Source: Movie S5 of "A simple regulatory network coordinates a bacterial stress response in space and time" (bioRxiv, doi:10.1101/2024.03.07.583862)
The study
The authors film single E. coli cells (AB1157 background, flhD deleted so cells do not escape) growing in narrow microfluidic trenches ("mother machine"), and follow fluorescent reporters of promoters controlled by the transcription factor OxyR during hydrogen peroxide (H2O2) treatment.

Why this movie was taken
It shows a dual-reporter strain, so two OxyR-controlled promoters can be compared in the same cells. The same trenches appear twice, in greyscale: top, PkatG-mYPet (katG, catalase; reporter on a plasmid); bottom, PgrxA-CFP (grxA, glutaredoxin-1; reporter on the chromosome). Brightness reports the reporter protein level in each cell; the two panels use different fluorescent proteins and gene copy numbers, so absolute brightness is not directly comparable. Each trench has a closed end, where the "mother cell" sits, and an open end, where medium flows past. Medium with 100 µM H2O2 is supplied from time 0. Frames are 3 min apart; the printed clock runs from -126 to 561 min. Scale bar 10 µm.

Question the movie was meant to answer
How does expression from the two promoters compare within the same cells, over time, before and during H2O2 treatment?

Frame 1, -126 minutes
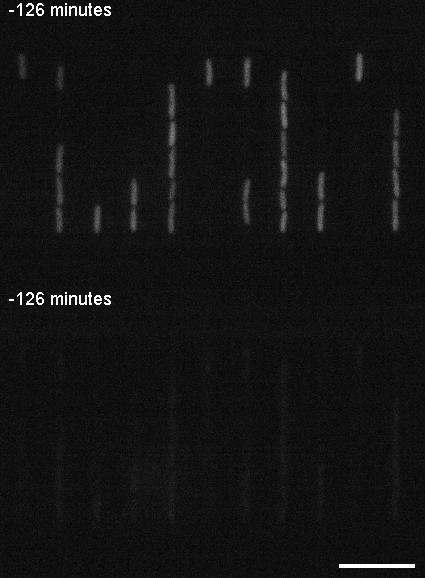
Each trench holds a small lineage of non-motile E. coli. The mother cell is retained at the closed end, and growth and division push its descendants toward the flowing medium. Most stacks share the same lower limit, so the closed end is probably at the bottom; the isolated cells near the top would then lie by the open end.

From other work, H2O2 oxidises OxyR to a disulfide form that activates katG and grxA. Catalase KatG destroys H2O2, while glutaredoxin-1 helps return OxyR to its reduced form, so the two genes feed back on the signal at different points. Scavenging by cells near the medium can also lower the dose reaching those deeper in. Both reporters are probably stable proteins, so their level reflects synthesis balanced against dilution by growth.

The cells are now untreated, 126 minutes before H2O2. PkatG-mYPet is already detectable in every visible cell and differs modestly between neighbours, even within one stack, which could reflect variation in plasmid copy number or promoter activity. PgrxA-CFP barely rises above background in the same cells. This sets each reporter's baseline, but does not show that katG is the more active promoter, because the fluorophores and gene copy numbers differ. Many trenches are only partly filled, leaving room for the lineages to grow.

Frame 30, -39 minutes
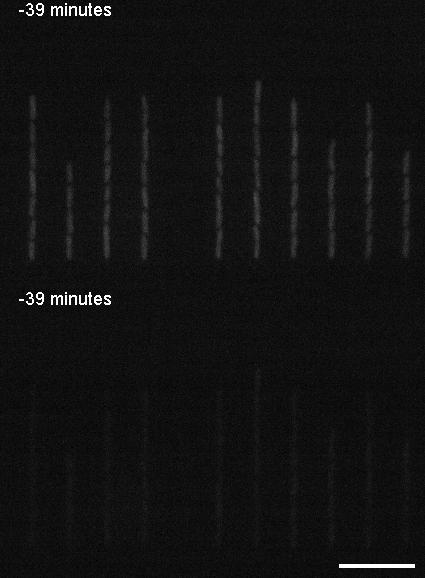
The lineages are growing exponentially and filling the trenches before any H2O2 arrives. Short stacks lengthen roughly three- to fourfold in 87 minutes, a doubling time near 46 minutes, while long ones stop at a common upper limit, where flow presumably removes surplus cells. The fixed lower ends support the closed-end assignment. Some isolated cells near the open end moved inward and founded or joined stacks; another was lost, leaving its trench empty.

PkatG-mYPet falls by about half in essentially all cells, so the first frame was not a settled baseline. Growth is probably diluting stable reporter carried over from the denser culture before loading. Nearly two doublings would have removed about three quarters of it, so some basal katG synthesis, or residual cell autofluorescence, must fill the difference. Photobleaching would only make that shortfall larger. Similar dimming across trenches and depths points to a shared cause rather than plasmid loss in individual cells. PgrxA-CFP remains barely above background, with little if any decline. Neither promoter shows induction.

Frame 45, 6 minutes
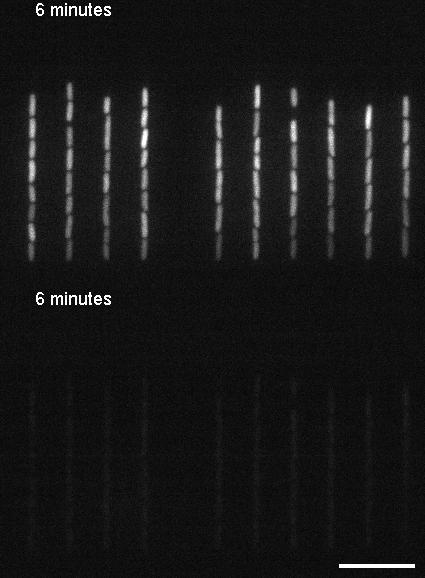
H2O2 has reached the cells, and OxyR has switched on katG almost at once. PkatG-mYPet is at its dim baseline at time 0, has about doubled in outer cells by 3 minutes, and by 6 minutes is five- to sixfold higher there and about twofold higher in mother cells. Transcription, translation and fluorophore maturation all fit within these minutes, so OxyR was probably oxidised very soon after the medium changed.

The response is graded from the first sign. Mother cells are dimmest, while cells nearer the medium are much brighter. H2O2 should diffuse the trench's length in about a second, so consumption by the outer cells, rather than slow arrival, probably shields those deeper in, as shown for this response in earlier trench experiments (PMC10935545). Neighbours still differ out of sequence, perhaps through plasmid copy number or promoter noise.

PgrxA-CFP shows at most a marginal rise in these same cells. That does not mean grxA is silent. In a companion strain carrying both PgrxA-mYPet and PgrxA-CFP (Movie S6), the mYPet reporter has doubled by 6 minutes while CFP is still near baseline. Much of the lag therefore belongs to the CFP reporter, through maturation, gene copy or detection, rather than to the promoter.

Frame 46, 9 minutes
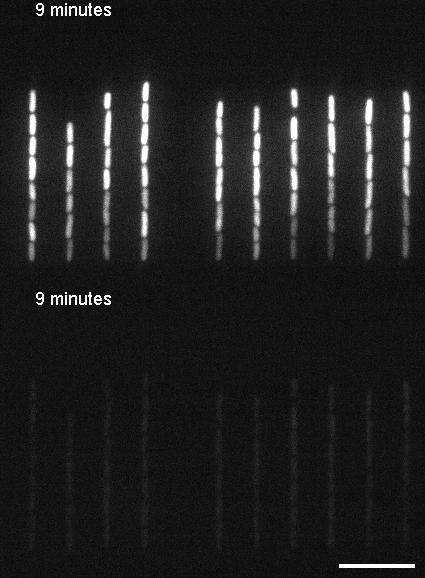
Cells at every depth are still making PkatG reporter, but those near the medium make far more. In three minutes the outer and middle cells brighten so strongly that many saturate the display, while mother cells gain about a third, nearly as large a step as in the previous three minutes. Shielding therefore lowers the rate of katG induction in the deep cells without yet ending it. The shift to bright is often abrupt from one cell to the next, as expected if each cell removes much of the H2O2 that reaches it. Fluorophore maturation means the signal trails promoter activity by minutes.

PgrxA-CFP has now begun to rise: after staying steady through the untreated period, it is nearly twice its baseline, by a similar amount in mother and middle cells and slightly more in outer ones. The change is small in absolute terms and hard to see by eye. Its evenness contrasts with the steep katG gradient, but early CFP is weak.

Two lineages have lost one or two outermost cells, probably carried off by flow, so their departure need not mean death.

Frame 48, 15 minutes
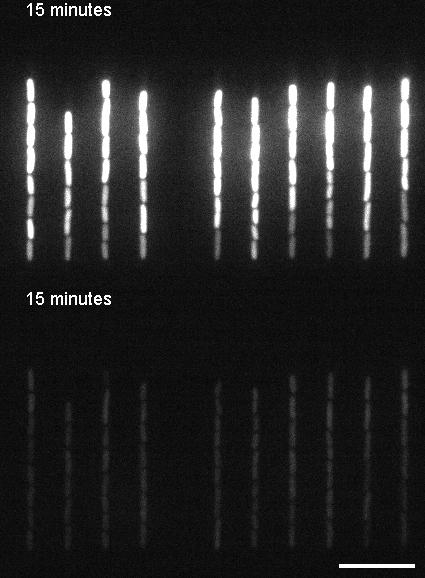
OxyR has now visibly induced grxA in every lineage and at every depth: PgrxA-CFP, just rising at 9 minutes, is three- to fivefold above baseline by 15 and clearly outlines whole stacks. The pattern differs from katG. Outer cells exceed mother cells less than twofold in PgrxA-CFP, whereas outer PkatG-mYPet saturates the display and mother-cell PkatG-mYPet is much lower. Bleed-through would have favoured those outer cells. The reporter protein does not explain the difference: with grxA's promoter driving mYPet in the companion strain (Movie S6), mother cells are nearly as bright as outer ones by 15 minutes, although saturation narrows that comparison. Possibly grxA responds strongly to little oxidised OxyR, whereas katG output keeps scaling with H2O2 dose.

Mother cells continue to gain katG reporter, about 30% in six minutes, but in slowing steps. Some neighbours keep their out-of-order ranking, fitting stable differences such as plasmid copy number.

Stacks lengthen about 6%, against 9% expected from the untreated rate, while cells deep in the stacks keep nearly their normal pace. Growth is therefore probably held back mainly in the outer cells, where H2O2 is highest.

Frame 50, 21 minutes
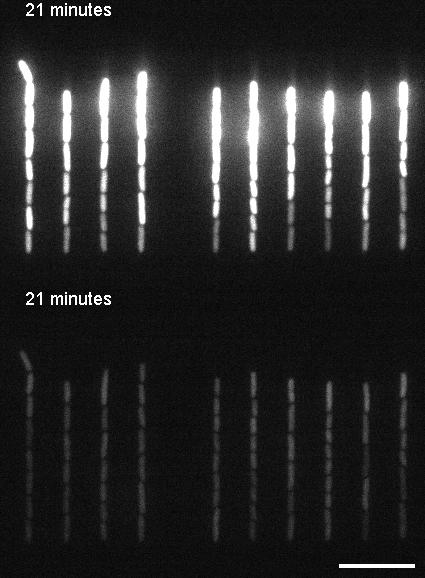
GrxA reporter keeps accumulating at every depth, while katG output in the shielded mother cells is levelling off. Mother-cell PkatG-mYPet rises only about 5–15% in six minutes and sits near four times its untreated level, so synthesis and late maturation there only slightly outpace dilution. PgrxA-CFP climbs by about half in the same cells and by about two thirds in outer ones. Because the outer cells gain fastest, grxA is also dose-sensitive, but on a shallower gradient than katG. Display saturation hides any further katG rise near the medium.

Growth continues unevenly. Cells deep in the stacks still elongate near the untreated rate, whereas the outermost few cells elongate at well under half of it in the latest interval, so whole stacks lengthen less than the untreated 9%. In earlier experiments the same dose halted the outermost one or two cells while inner ones recovered quickly (PMC10935545). The cell above one mother separates into two similarly bright daughters. One outermost cell is pushed past the trench mouth and tilts, probably in the flow, confirming the open end. About six other lineages lose their outermost cell, consistent with washout.

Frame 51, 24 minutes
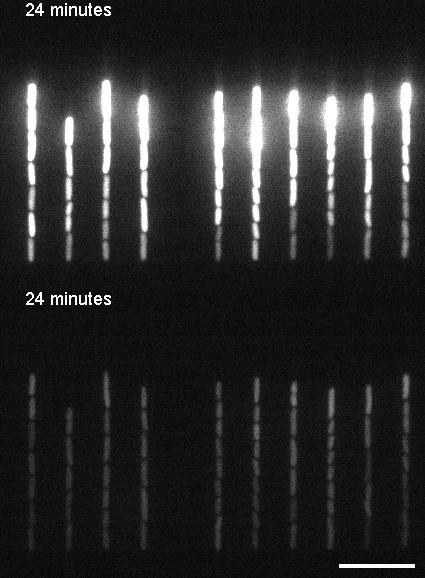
The two reporters are parting: katG reporter has stopped rising in the mother cells while grxA reporter still accumulates outside them. Mother-cell PkatG-mYPet is flat or marginally lower, as expected if weak synthesis there now only about matches dilution by growth, while the outer cells remain saturated. PgrxA-CFP is unchanged in mother cells but gains roughly 12–15% in middle and outer cells within three minutes, so its gradient toward the medium steepens slightly.

Neighbours also keep their ranking: one lineage still has a dim PkatG-mYPet cell between two brighter ones, so exposure by depth cannot explain all the variation.

Lineages that keep all their cells lengthen about 1–4%, below the untreated pace of roughly 4.5%. The deeper cells keep that pace, while the outer cells elongate at about half of it, so the slowing belongs to the most exposed cells. The cell tilted out of its trench is gone, supporting washout, and two other lineages lose outer cells, bringing their inner siblings closer to the medium.

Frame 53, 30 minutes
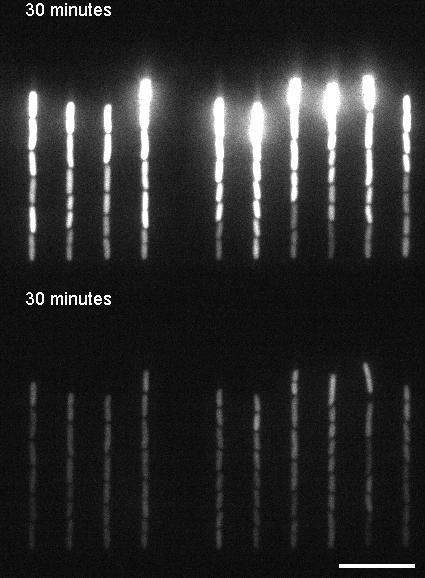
The grxA response is still building after katG has peaked. PgrxA-CFP rises about 10% in mother and middle cells and nearly 15% in outer cells over six minutes, although growth alone would have lowered it by 8%. Mother-cell PkatG-mYPet instead slips by about 7%, close to dilution, so little new katG reporter is being made there. CFP maturing late could contribute, but the katG promoter is probably already quieter in shielded cells.

Stacks that keep all their cells lengthen about 7–11% in six minutes, matching the untreated rate, and the outer cells now take a larger share of that growth than before. They are recovering, or the slowest have been carried away.

The two reporters can disagree within one cell: in one lineage a mid-stack cell saturates PkatG-mYPet yet has less PgrxA-CFP than the pair just below it. Shared H2O2 exposure cannot explain that; plasmid copy number or gene-specific noise probably contributes.

Five lineages lose outer cells, and another's outermost cell tilts at the trench mouth. Newly exposed cells do not visibly jump in PgrxA-CFP, though any response would lag; katG saturation limits the same test there.

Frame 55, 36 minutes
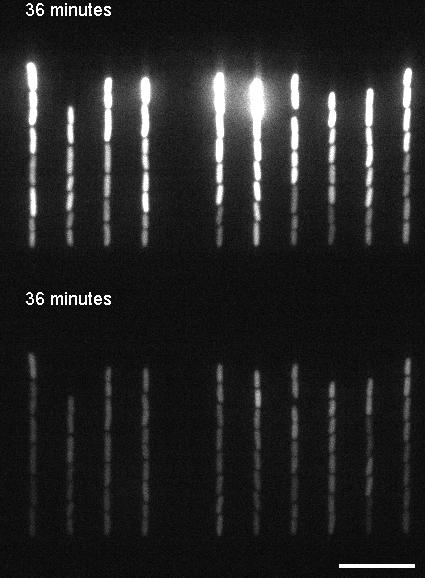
Growth and washout are turning over the lineages, while neither promoter shows a new surge. Stacks that keep all their cells lengthen about 7–9% in six minutes, so division continues at the untreated pace; five others lose outer cells, including the tilted one. Mother-cell PkatG-mYPet and PgrxA-CFP stay nearly flat, implying that modest synthesis still offsets dilution.

Glow around the brightest cells partly gets past katG saturation. Cells newly exposed by washout lack the strong glow of those they replaced, and so do outermost cells that reach just as far out in intact lineages. Current position therefore does not set reporter level alone; accumulated exposure, plasmid copy number or maturation lag probably contribute.

The cell with high PkatG-mYPet but low PgrxA-CFP now appears as two daughters, both still mismatched. Stable reporters passed on at division would preserve such a difference, so it need not mean the promoters differ now. The mother in that trench also appears to have divided, giving two similarly dim daughters.

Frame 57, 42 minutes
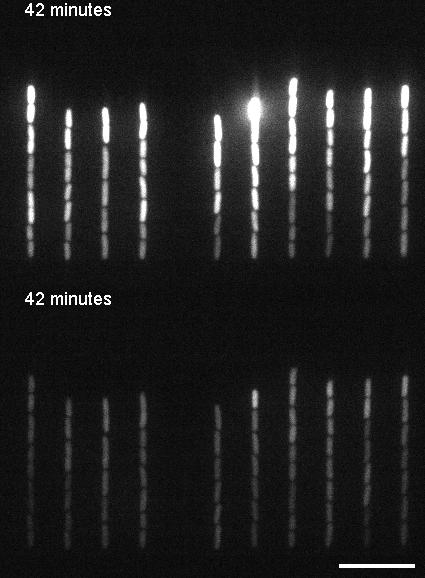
Washout is now removing many of the cells with the largest reporter burst, while growth inside the trenches continues undiminished. Six of ten lineages lose outer cells; the others lengthen about 5–10% in six minutes, near the untreated pace. Strong PkatG-mYPet glow leaves with the lost cells in most trenches, and the siblings now outermost have not yet replaced it. That could mean weaker induction at the mouth or simply too little time, since reporter lag and display saturation limit the test.

One intensely glowing cell remains, pushed outward by growth beneath it and now outermost. It also has the brightest PgrxA-CFP in the field, as it did before it was exposed, so here the two promoters probably share a cause, such as unusually oxidised OxyR or slower dilution; bleed-through could contribute. The mismatched daughters elsewhere persist, so the correlation is incomplete.

In mother cells the promoters now separate. PkatG-mYPet has dropped about 15% below its 30-minute level, as fast as growth alone would dilute it, so katG synthesis there is nearly off. PgrxA-CFP has held at about five times its untreated level over the same 12 minutes, so new grxA reporter is still being supplied.

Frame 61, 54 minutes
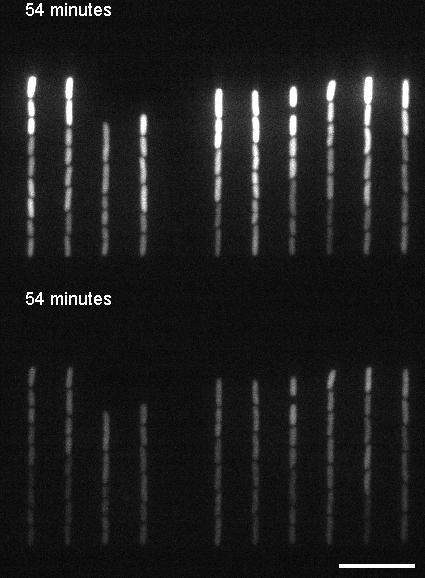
The shielded cells have almost stopped making katG reporter but keep making grxA reporter. PkatG-mYPet fades in mother and mid-stack cells by about 13–20% in 12 minutes, roughly what growth alone would cause, with several once-saturated cells back within display range. PgrxA-CFP stays level in the same cells, so its synthesis must about balance dilution. The katG response therefore behaves as a transient pulse inside the stacks, the grxA response as a sustained one.

Lineages that keep all their cells lengthen about 17–20% in 12 minutes, the untreated pace.

Washout changes who is exposed. One lineage abruptly lost its saturated outer cells, leaving a sibling with only moderate PkatG-mYPet outermost. It does not visibly brighten over about three minutes, which is too short to judge given maturation lag.

The exceptionally bright cell stayed high in both reporters without visibly dividing, then was flushed away; its much dimmer siblings show that its state was individual rather than lineage-wide. Elsewhere one outermost cell has separated from its stack and another tilts at the mouth, probably about to leave.

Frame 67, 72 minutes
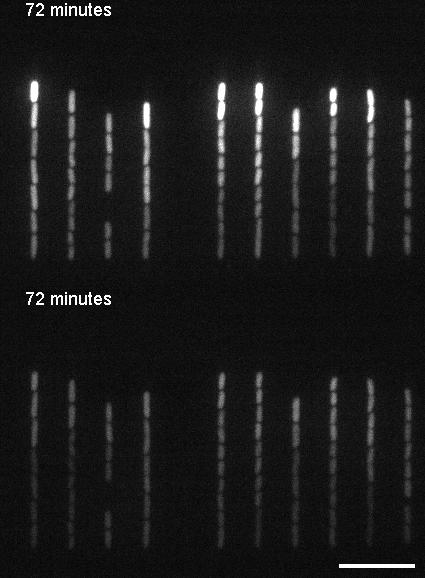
Cells newly exposed to the medium are inducing katG again. The sibling left outermost in the short third stack, only moderately bright at 54 minutes, brightens by 60 minutes and saturates PkatG-mYPet by 63. Two other lineages repeat the sequence: once flow removes their saturated outer cells, moderately bright siblings reach near-saturation within six to nine minutes. OxyR is probably reoxidised when a cell loses the neighbours scavenging H2O2 on its behalf, so the outer zone is renewed by exposure as well as inheritance.

PgrxA-CFP also rises in the short-stack sibling, but by only about a fifth. Deep cells surge in neither reporter: their PkatG-mYPet keeps falling, consistent with continued shielding.

Growth stays near the untreated pace: one lineage lengthens about 25% in 15 minutes. The responding cells in the short stack are later lost, and a gap opens above its innermost pair; the remaining siblings keep their lengths but sit further out, so they probably slid. A similar, smaller gap opens in the last lineage. Two recently exposed lineages remain only moderately bright.

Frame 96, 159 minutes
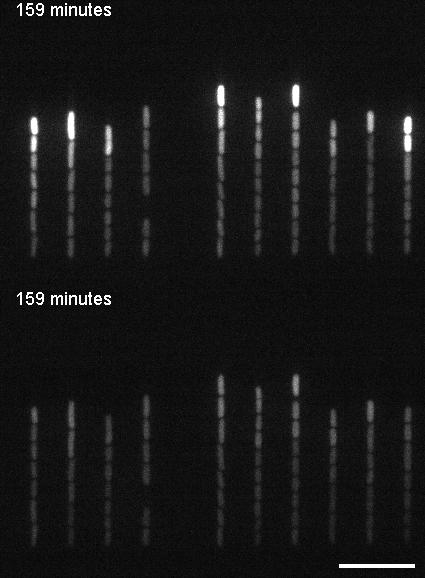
The lineages now keep only a thin, constantly renewed zone of high katG expression at their exposed ends. Growth and washout remove the bright outer cells, and the siblings behind them then induce. One lineage was uniformly dim in PkatG-mYPet at 117 minutes; by 129 its outer cells were saturated and glowing, while it lengthened close to the untreated pace. By 159 those cells were gone.

Behind this zone, mid-stack cells are dimmer in PkatG-mYPet than at 72 minutes, and mother cells are back to about one and a half times their untreated level. They fall less than growth alone would predict, so some synthesis continues. PgrxA-CFP in mother cells instead stays about fourfold above its untreated level, so the sustained response deep in the stacks is mainly grxA's.

PgrxA-CFP declines inward more gradually, and at the exposed end it follows more slowly: in the lineage that re-induced it climbs by about half over 30 minutes, while PkatG-mYPet saturates within about six. In the last lineage the two outermost cells newly saturate PkatG-mYPet with only modest PgrxA-CFP, while dimmer PkatG-mYPet cells elsewhere match or exceed it. Perhaps katG needs more oxidised OxyR; CFP lag, plasmid copy number and inherited reporter remain alternatives.

The old gap has closed as cells grew, and another lineage has just opened one.

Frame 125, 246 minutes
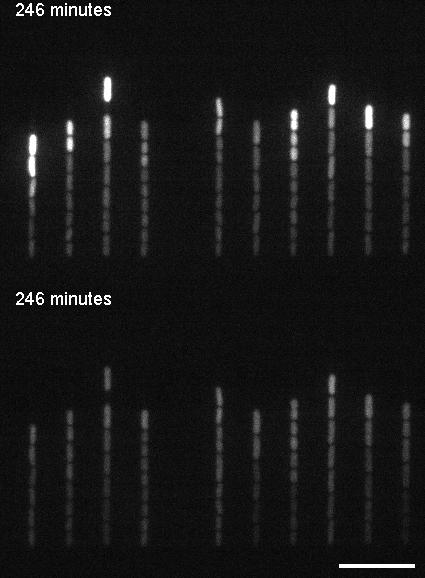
Each lineage keeps cycling through exposure, katG induction and washout on its own schedule, which fits local loss of scavenging neighbours better than a fluctuating H2O2 supply. The first lineage lengthens about 21% between 216 and 231 minutes, near the untreated pace, then loses its bright outer cells. Siblings that were dim behind them saturate PkatG-mYPet by 246 minutes. The ninth repeats this in the same 15 minutes, and the second does so twice: its outermost cell goes from dim to near-saturated between 225 and 234 minutes, and a new pair brightens after the next loss. The fourth has just lost its brightest cells, and the outermost survivors are still dim.

PgrxA-CFP changes less at these events: it stays modest in the third lineage when PkatG-mYPet glows strongly at 231 minutes, and in the first lineage's newly saturated cells. CFP lag could explain part of that. Across all cells the two reporters still rank alike, both high at the mouth and low inside, so they are coupled through exposure even where single cells differ.

Mother cells never join these strong pulses. Their PkatG-mYPet is steady, only slightly above its untreated level, over nearly two doublings. PgrxA-CFP looks faint but is about fourfold above its own untreated level, so grxA's promoter remains active where katG's is almost at rest.

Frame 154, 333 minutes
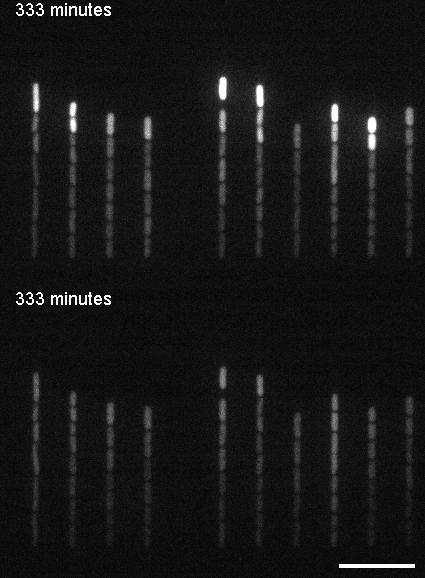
The lineages remain in the same long-lived cycle, and it runs fast: after bright cells leave, the newly exposed end usually saturates PkatG-mYPet again within about 6–12 minutes. The third lineage, left with only dim cells by 261 minutes, has four saturated cells by 276; after those wash out, its outer end saturates again at 309–312 and at 321–324, with dim survivors between. The second flares and fades several times too, near 280, 300, 321 and 333. How quickly flow removes each bright cell therefore sets much of the rhythm, although plasmid copy number or inherited KatG could still vary the response.

The first lineage lengthens about 21% from 246 to 261 minutes, so a stack with an intensely induced end keeps growing. Its glowing cells have only modest PgrxA-CFP, whereas the sixth's outermost cell at 303 is high in both. Such scatter need not mean that the promoters are regulated apart: in the companion strain with grxA's promoter on both reporters (Movie S6), the two signals also fluctuate together only moderately within a trench.

A gap opens above the third lineage's innermost pair at about 258 minutes, yet that pair stays dim: shielding probably depends on peroxide consumption further out, not cell contact. In mother cells PkatG-mYPet stays close to its untreated level while PgrxA-CFP stays severalfold above its own.

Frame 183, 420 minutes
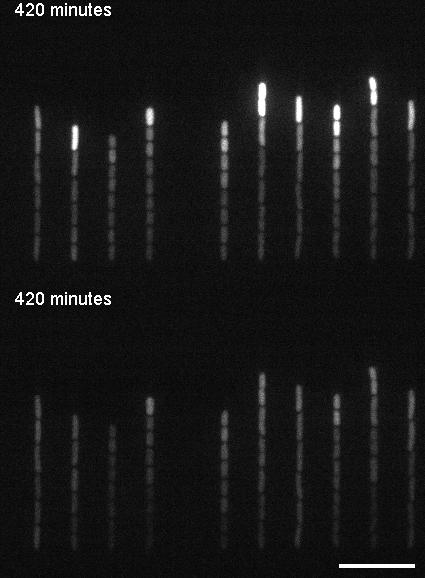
Exposure drives katG in pulses that can reach several cells deep. The sixth lineage is uniformly dim at 363 minutes after losing its bright cells; its two outer cells near saturation by 369, and by 378 its outer four saturate PkatG-mYPet, probably because H2O2 penetrates further until new catalase restores shielding. The lineage lengthens about 22% meanwhile, near the untreated pace. The seventh lineage brightens about every 12–20 minutes, longest at 357–372 and 396–408, with washout and dim survivors between. The first brightens partly three times between 354 and 387, loses cells each time, and saturates only at 402. Washout often interrupts a pulse before it peaks.

One departure is caught in the act: at 384 minutes the sixth lineage's glowing outermost cell leaves a long wavy PkatG-mYPet streak downstream and is already missing from the PgrxA-CFP image of the same time point. Flow probably swept it away tumbling during the exposure; leakage of its contents is less likely.

PgrxA-CFP is modest inside the sixth lineage's burst and in the second's saturated cell now, yet high alongside katG in the fourth's outermost cell. Mother cells remain unpulsed: PkatG-mYPet is close to its untreated level, while PgrxA-CFP, though faint, is still two- to sixfold above its own.

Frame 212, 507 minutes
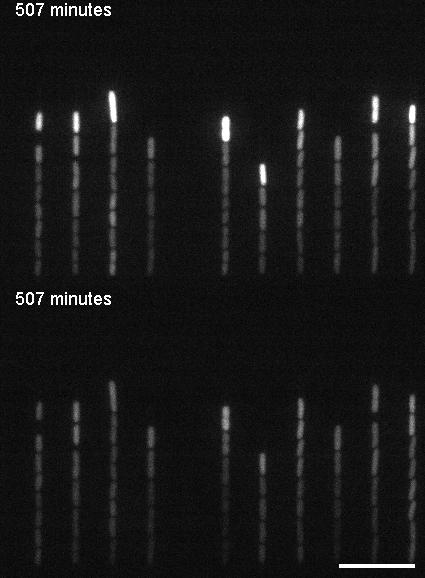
The sixth lineage shows that a katG pulse can start in several cells at once and outlast the cells that shield them. After it loses outer cells at about 486 minutes, its outer few cells, only moderately bright at 492, reach high PkatG-mYPet together by 498–501. The outermost of them then wash out, and by 507 a sibling from the inner edge of this bright zone faces the medium, already saturated. Its induction therefore preceded its own exposure: the H2O2 reaching it had probably risen when the earlier losses thinned the shield. Its PgrxA-CFP also rises by about half between 492 and 507.

Elsewhere exposure, induction and washout continue. The tenth lineage goes from dim at 450 minutes to saturated at 459–462 while lengthening about 19%, near the untreated pace. It brightens again by 480 and 492, with dimmer survivors between, so pulses return well within one doubling.

The promoters still couple unevenly: the fifth lineage's outermost cell is high in both, the third's mainly in PkatG-mYPet. The third's innermost cells also exceed some siblings further out in PkatG-mYPet without matching PgrxA-CFP. Exposure cannot easily explain that; plasmid copy number is a likely cause. Most other mother cells have PkatG-mYPet near the untreated level and PgrxA-CFP above its own.

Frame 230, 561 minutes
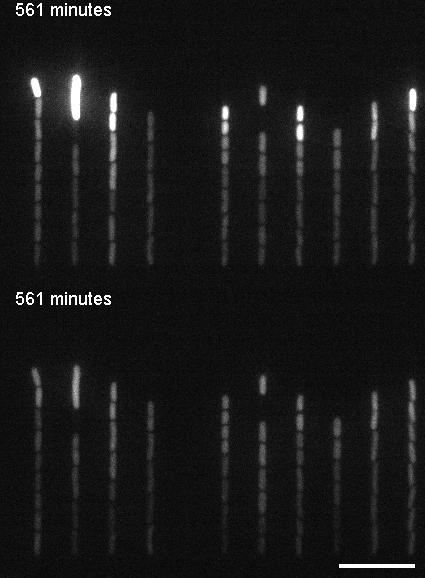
The lineages end the movie still cycling through exposure, katG induction and washout. The sixth rebuilds its stack after its large loss, lengthening about 60% by 543 minutes, close to the untreated rate, although its outer cells saturate PkatG-mYPet. Its PgrxA-CFP climbs with it, from moderate at 507 to among the highest in the field by 543 across several outer cells, so grxA can also mount a large response when exposure lasts. The fifth is uniformly dim at 552, yet its two outermost cells are bright by 561.

One cell departs from this. In the second lineage an unusually long cell rises from moderate to intensely glowing PkatG-mYPet between 540 and 546 minutes, overtaking the dimmer sibling still outside it, which then leaves. It elongates at roughly half the normal pace without visibly dividing and ends with the strongest PgrxA-CFP in the field. Heavier internal stress probably slowed its growth and division, so reporter accumulated with less dilution. Because it outshone a more exposed neighbour, position alone does not explain it.

A gap in the third lineage opens as its outer cells shift outward, then closes, favouring sliding over lysis. Mother cells end with PkatG-mYPet close to its untreated level and PgrxA-CFP about fourfold above its own: katG pulses sharply with exposure, while grxA stays on throughout the stack and rises more slowly at the mouth.

